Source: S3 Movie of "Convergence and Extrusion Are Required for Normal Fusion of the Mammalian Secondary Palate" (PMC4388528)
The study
The authors film living explants of embryonic day 14.5 mouse palate, in which two palatal shelves have recently adhered, to see what epithelial cells do during tissue fusion; elsewhere they test the role of actomyosin.

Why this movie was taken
It is a high-magnification view of the epithelium between the shelves in the anterior palate, with no drug stated. The explant appears to be K14-Cre; ROSA26 mTmG/+ (from the matching figure): membrane GFP (green) marks epithelial cells, membrane tdTomato (red) marks cells without Cre recombination, such as mesenchyme. Single panel, confocal section Z3 (10 µm deep). Solid coloured surfaces were drawn by hand in Imaris to label individual cells, so these colours are not fluorescence. Thin lines are tracks of the surfaces, coloured by time (bar at bottom, violet early to red late). One image every 10 min for 12 h 30 min; clock at lower right. Scale bar 10 µm.

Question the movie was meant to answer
How do the positions of individual epithelial cells, and their contacts with neighbours, behave over time where the two shelves meet?

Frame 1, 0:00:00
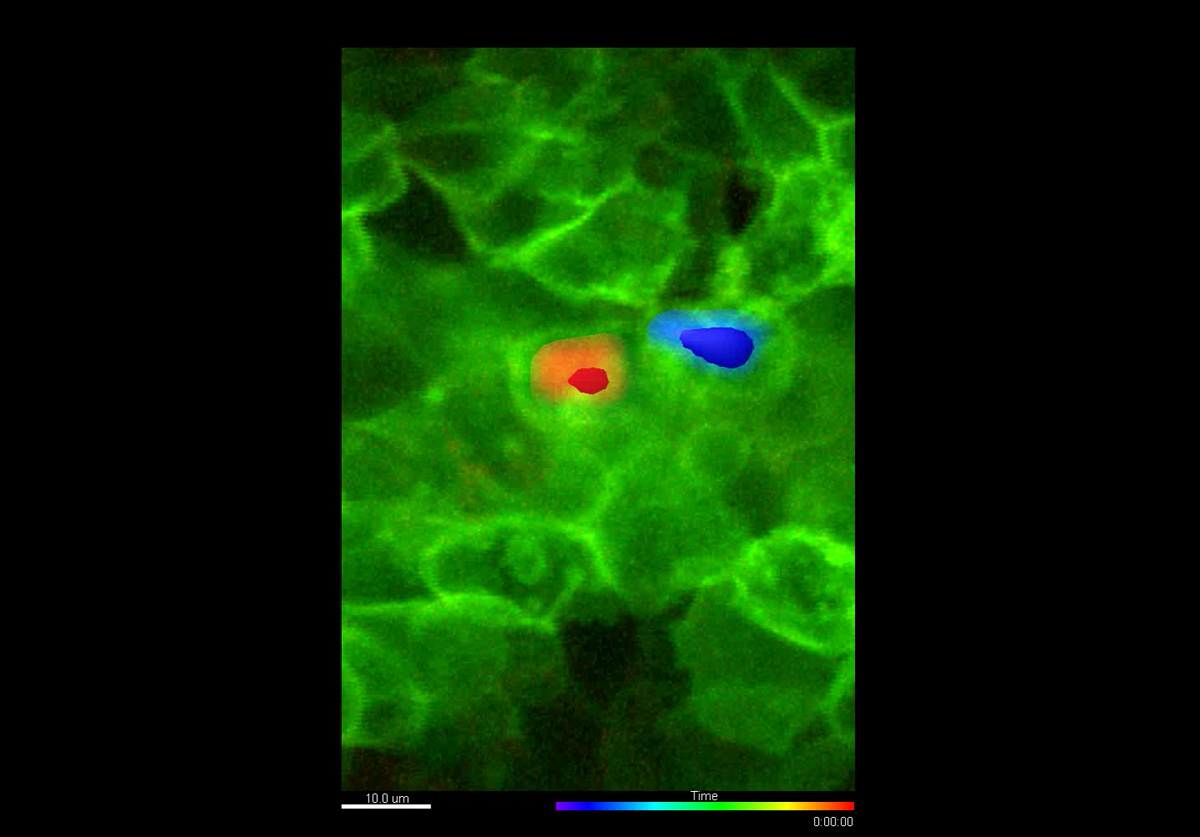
The secondary palate forms when two shelves, each a mesenchymal core covered by epithelium, meet at the midline and adhere. Their epithelia then merge into a shared seam, which must be removed so that mesenchyme becomes continuous across the palate. Work on palate fusion has proposed cell death, migration out of the seam and conversion to mesenchyme as routes of removal. Any route that keeps the cells alive requires them to shift past one another, remodelling cadherin junctions while the sheet stays cohesive, probably with actomyosin supplying the force. Following individual cells tests whether neighbours stay together or trade places.

At the start, this plane lies almost wholly within epithelium: membrane GFP outlines closely packed cells of irregular, often polygonal shape. Some borders are crisp, while those around the centre are diffuse, probably because membranes there slope through the optical section. tdTomato is barely detectable at this display setting. In the study's wider view of this same field (S1 Movie), dim tdTomato-positive mesenchyme flanks the epithelium, so the larger dark patch at its edge is probably mesenchyme; smaller ones could be spaces. The two hand-marked cells have centres about 15 µm apart, with some 4 µm of GFP-positive tissue between their drawn surfaces, so direct membrane contact is not established. No movement can be judged yet; this arrangement is the baseline.

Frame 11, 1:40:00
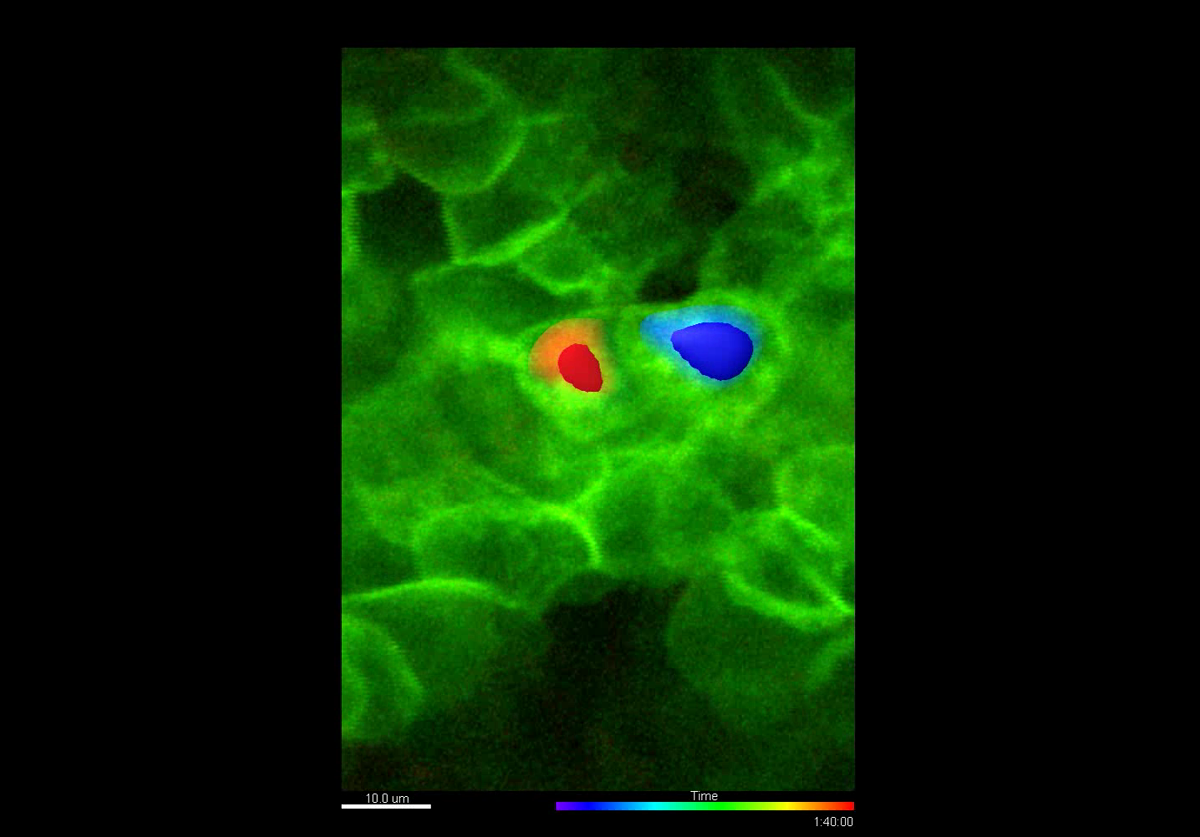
The epithelium is remodelling around a pair that has not yet traded places. Over 100 minutes the two marked cells shift by only about a micrometre or so and keep their spacing and order, with the GFP-positive strip still between them. The varying size of their drawn surfaces is partly hand tracing, so it is weak evidence for shape change.

Their neighbours change more. On the side with the unlabelled gaps, cell outlines are redrawn, and the gap beside one marked cell becomes a compact pocket against its border. At the opposite end, a rounded cell flattens into a narrower, oblique profile, and the unlabelled area widens between curved cell edges. Cells could be pulling on shared junctions and sliding past one another, probably through actomyosin tension. Movement through this single plane would look similar, so lost contacts or opening spaces cannot be claimed. Neighbouring membranes remain closely apposed across most of the sheet, consistent with movement while staying cohesive.

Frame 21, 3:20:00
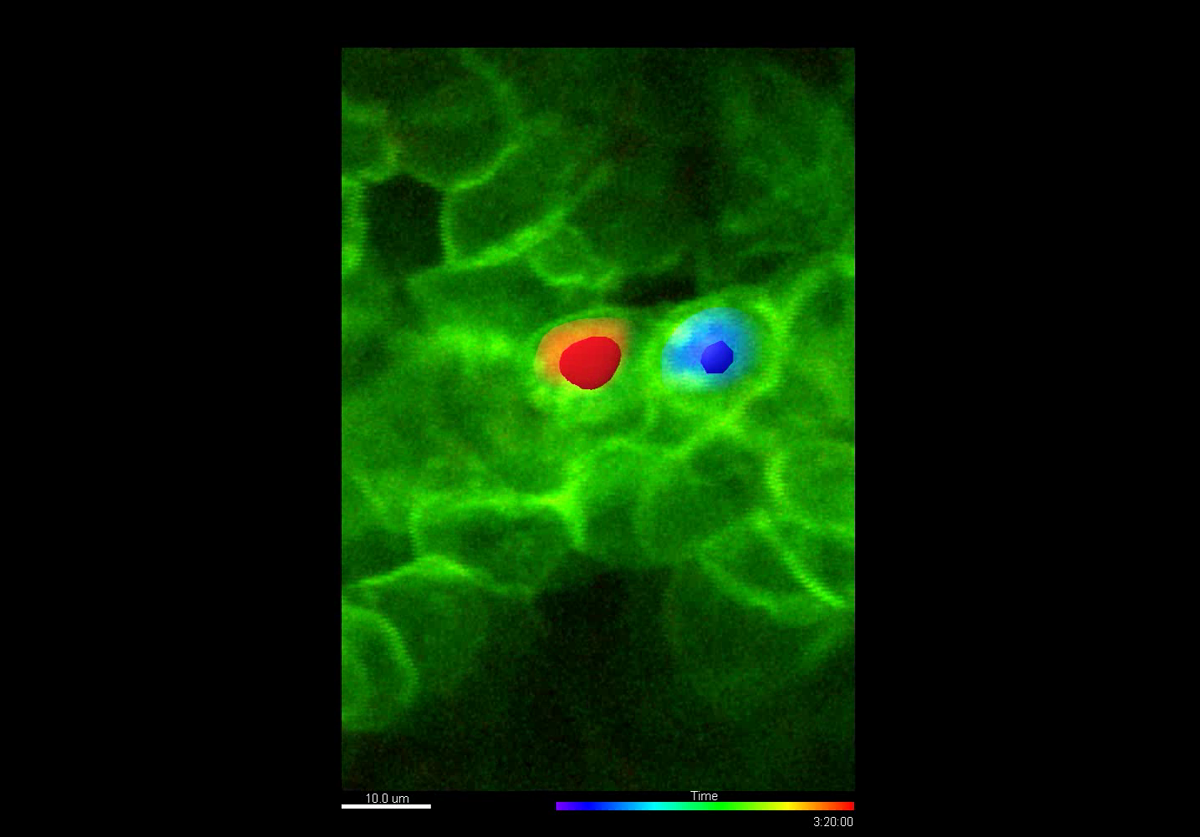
The marked pair still holds its order, so this local part of the seam stays cohesive while the cells around it adjust. Each marked cell moves only about 1–2 µm, which argues against rapid migration here so far, and their centres come slightly closer, from about 15 to 14 µm. One changes from a tapered to a rounder profile, within a clearer GFP-positive rim. In the study's wider view of this field, where no surfaces hide the membranes, the rims of the two cells press together from about 2:30, so they are probably direct neighbours and the strip between them is their adjoining edges.

The neighbours keep reshaping gradually. The pocket flattens into a slit along the pair, and on the opposite side a three-way junction shifts by a couple of micrometres as the cell on one side shortens and the one on the other gains a domed edge. Shortening and lengthening of shared junctions under actomyosin tension would probably produce this, but tilting through the plane could too. No completed neighbour exchange is visible.

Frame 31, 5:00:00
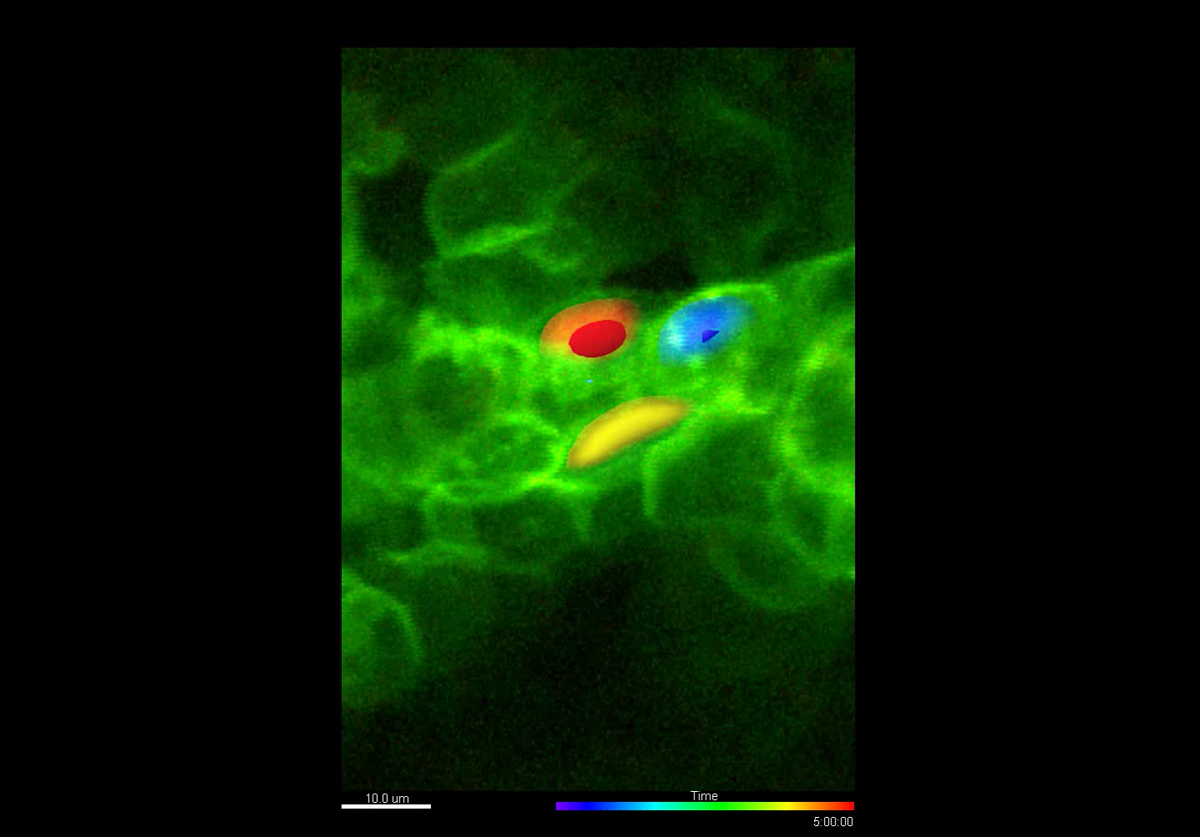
The epithelium now narrows sharply around the marked cells, from about 50 to 30 µm across, as its flanking cells fade from the plane. GFP in the core stays equally bright, so bleaching does not explain this. The bright far-side border of the core also moves about 2 µm toward the pocket, while many flanking cells fade roughly where they lie. Cells are therefore probably both converging on the midline and leaving this depth; other work describes seam epithelium migrating along the oral-nasal axis (PMC6562562), and tilt could add to the effect.

Within the band, the pair shifts 2–3 µm toward the pocket, much of it shared with the tissue. It keeps its order and its centres draw from 14 to 12 µm apart. A third epithelial cell is followed from 3:30 on the pair's pocket-far side. A dark outlined profile already lay there in the study's wider view at 3:10, so it need not have just arrived. It changes from a wedge to a spindle of similar area, 30–40 µm². Beyond it, the domed neighbour keeps its curved edge while the junction at its side sharpens, suggesting contact remodelling. The third cell has not entered between the pair.

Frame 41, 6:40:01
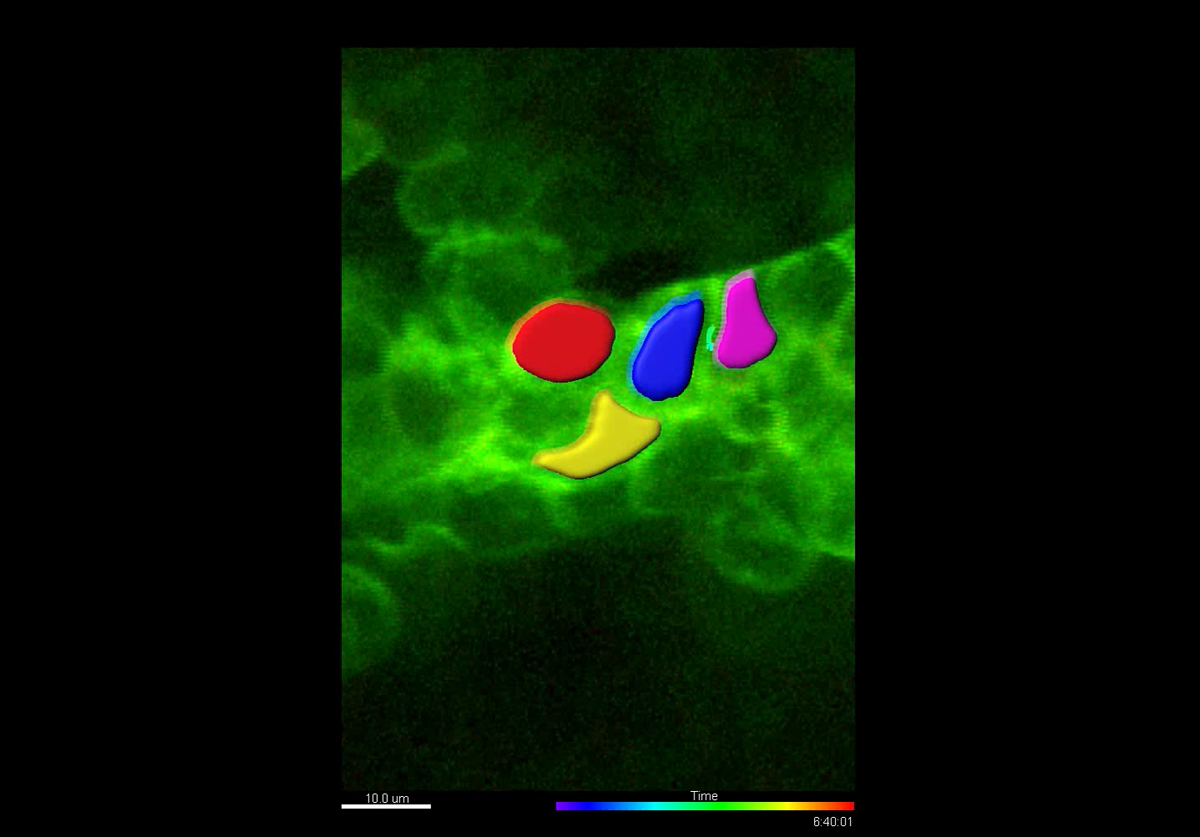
The local group travels together along the seam while the marked cells reshape, and none has swapped places. The original pair shifts about 3.5–4.5 µm and the third cell about 2 µm. Unmarked cells shift 2–3 µm the same way, so drift or shared tissue movement explains most of it.

The pair's centres stay about 12 µm apart. The gap between their drawn surfaces falls only from about 3 to 2.5 µm, and the marked profiles enlarge abruptly at about 6:00, too suddenly for growth, so this is not good evidence that the cells approach each other. The pair member nearest the third cell elongates away from the pocket-side border, while the third cell turns from a spindle into an angular profile with a corner pointing between the pair. Junctional actomyosin tension could draw these cells toward a shared vertex, an early step toward intercalation, but the third cell's centre remains about 11 µm from the line joining the pair.

By 6:10 a fourth cell is followed, on that pair member's far side; it is slender, then a wedge tapering to the same border. It may have entered from another depth or simply become traceable. Neighbours remain apposed throughout.

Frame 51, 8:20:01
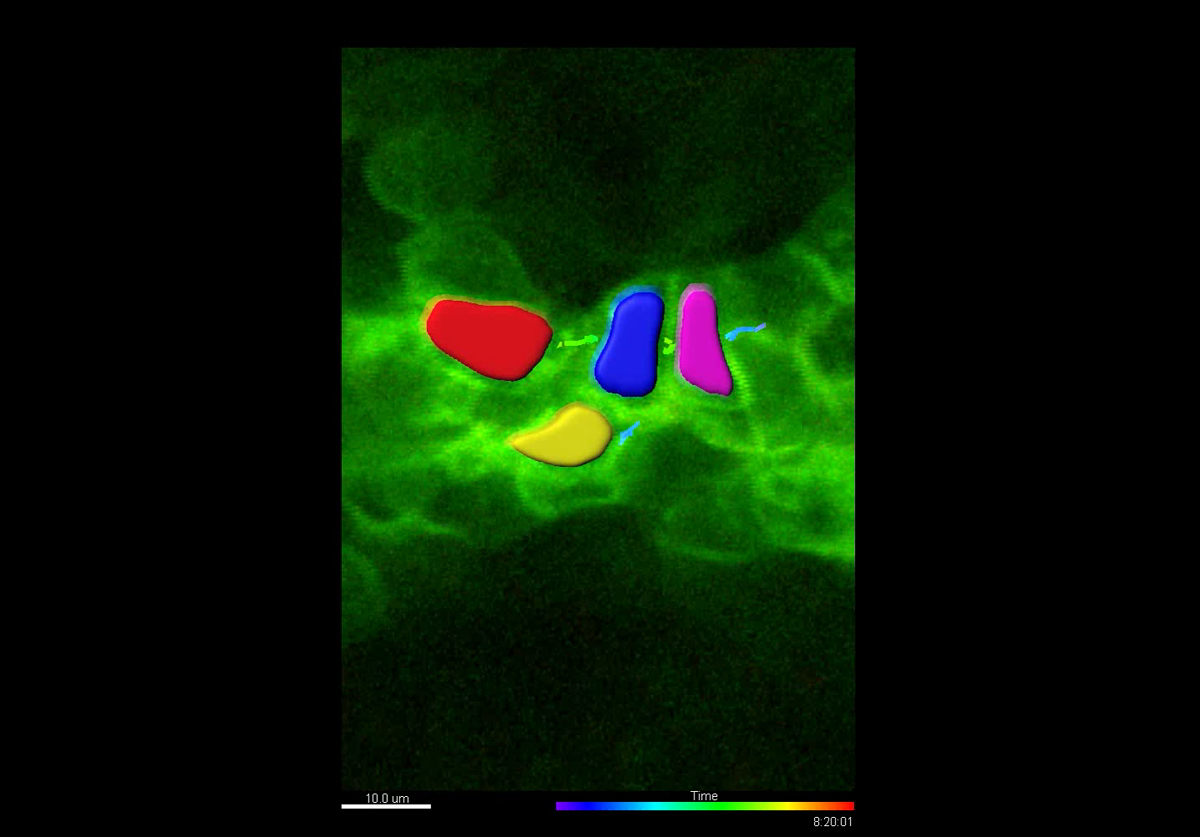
The original pair is moving apart, reversing its earlier approach. Their centres separate from about 12 to 14.5 µm by 7:30 and to 16 µm at 8:20, which only restores roughly the spacing they had at the start. The member farther from the fourth cell moves about 8 µm along the seam, whereas its partner and the third and fourth cells move only about 4–5 µm. Unmarked neighbours shift a similar few micrometres, so much of this is shared tissue movement or drift. The last 2 µm of the departing cell's travel comes in one 10 min step as its drawn outline lengthens. In the study's wider view, bright GFP inside that cell moves about 5 µm and a spot inside its partner about 3 µm, so the extra separation is real but smaller than the drawn outlines suggest.

GFP-positive tissue still fills the widened space, so the sheet rearranges without visibly breaking. Meanwhile the other pair member and the fourth cell stay side by side as parallel columns, and the wider view shows a single membrane line between them: this contact persists.

The third cell loses its corner and rounds into a teardrop, weakening my earlier suggestion that it was intercalating between the pair. Uneven junctional tension could drive the separation; tilt and tracing may alter the outlines.

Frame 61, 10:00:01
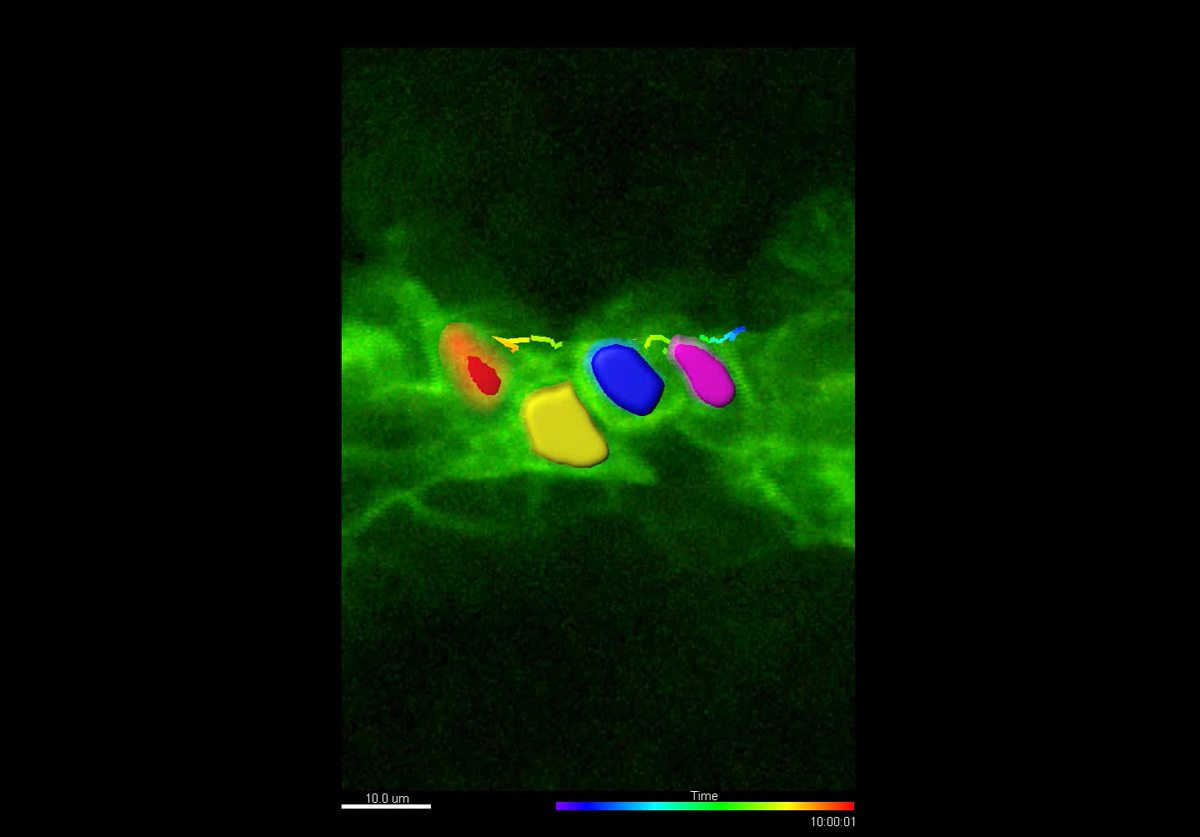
The third cell is now wedging between the pair, so my earlier suggestion that it was intercalating, which I weakened last time, gains support. The pair's separation first reverses: at 8:30 their centres are back to about 12.5 µm and their surfaces 2 µm apart. They then part again, to 16–17 µm by 9:20–10:00. From 8:40 the third cell's teardrop becomes an angular profile pointing into the opening space, and the wider view of this field shows a bright-edged cell with its tip there. Its centre goes from about 11 to 6 µm off the line joining the pair, mainly because both pair members shift toward it. The exchange is incomplete.

The gap between the pair's surfaces reaches about 9 µm, but this partly reflects a smaller outline. The departing member's surface shrinks from about 9:10, shifts onto a darker profile, and fades almost completely by 9:30 before partly reappearing. It may be changing depth, or the tracing may have moved to another part of the cell or a neighbour; this is not evidence of death. Its former partner and the fourth cell shorten and tilt but remain side by side.

The GFP-positive band also narrows, from about 30 to 23 µm, as outer profiles fade. Cells squeezing inward under actomyosin tension could explain this, as could tissue tilt or movement out of plane.

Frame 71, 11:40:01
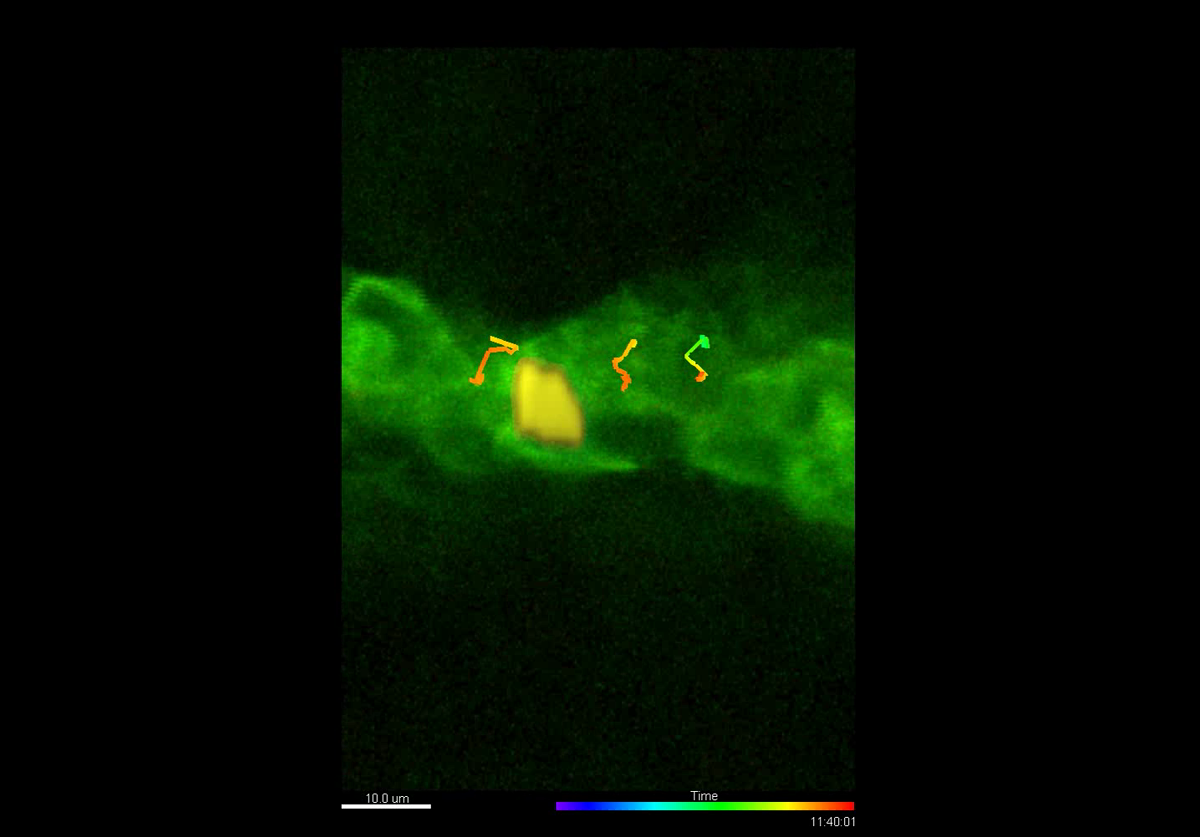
The third cell's marked surface advances toward the space between the original pair, but whether the cell itself moves is uncertain. Mostly between 10:30 and 10:50, the surface's centre shifts about 3–4 µm and turns from oblique to upright, while the GFP-positive edge on its pocket-far side barely moves. In the study's wider view, where the membranes are not covered, the surface sits on a dark profile at 10:30. That profile stays beside the edge while the surface is extended across a GFP-bright border onto a brighter profile nearer the pocket. The step could therefore be a change in tracing, or one cell whose section looks divided. The surface then holds about 3 µm from the line joining the pair's last recorded positions.

The exchange cannot be confirmed, because the departing member's surface is gone by 10:30, and those of its former partner and the fourth cell by 11:10. Those two were still side by side at 10:50. The departing cell's surface had recovered strongly at 10:20, which argues against steady sinking from the section.

GFP outlines blur where the marked cells were lost, so they probably left this plane or became untraceable; nothing here shows death. The epithelial band thins to about 18 µm yet stays continuous, consistent with cells converging through actomyosin tension, or with tilt. tdTomato is too dim to show whether mesenchyme replaces it.

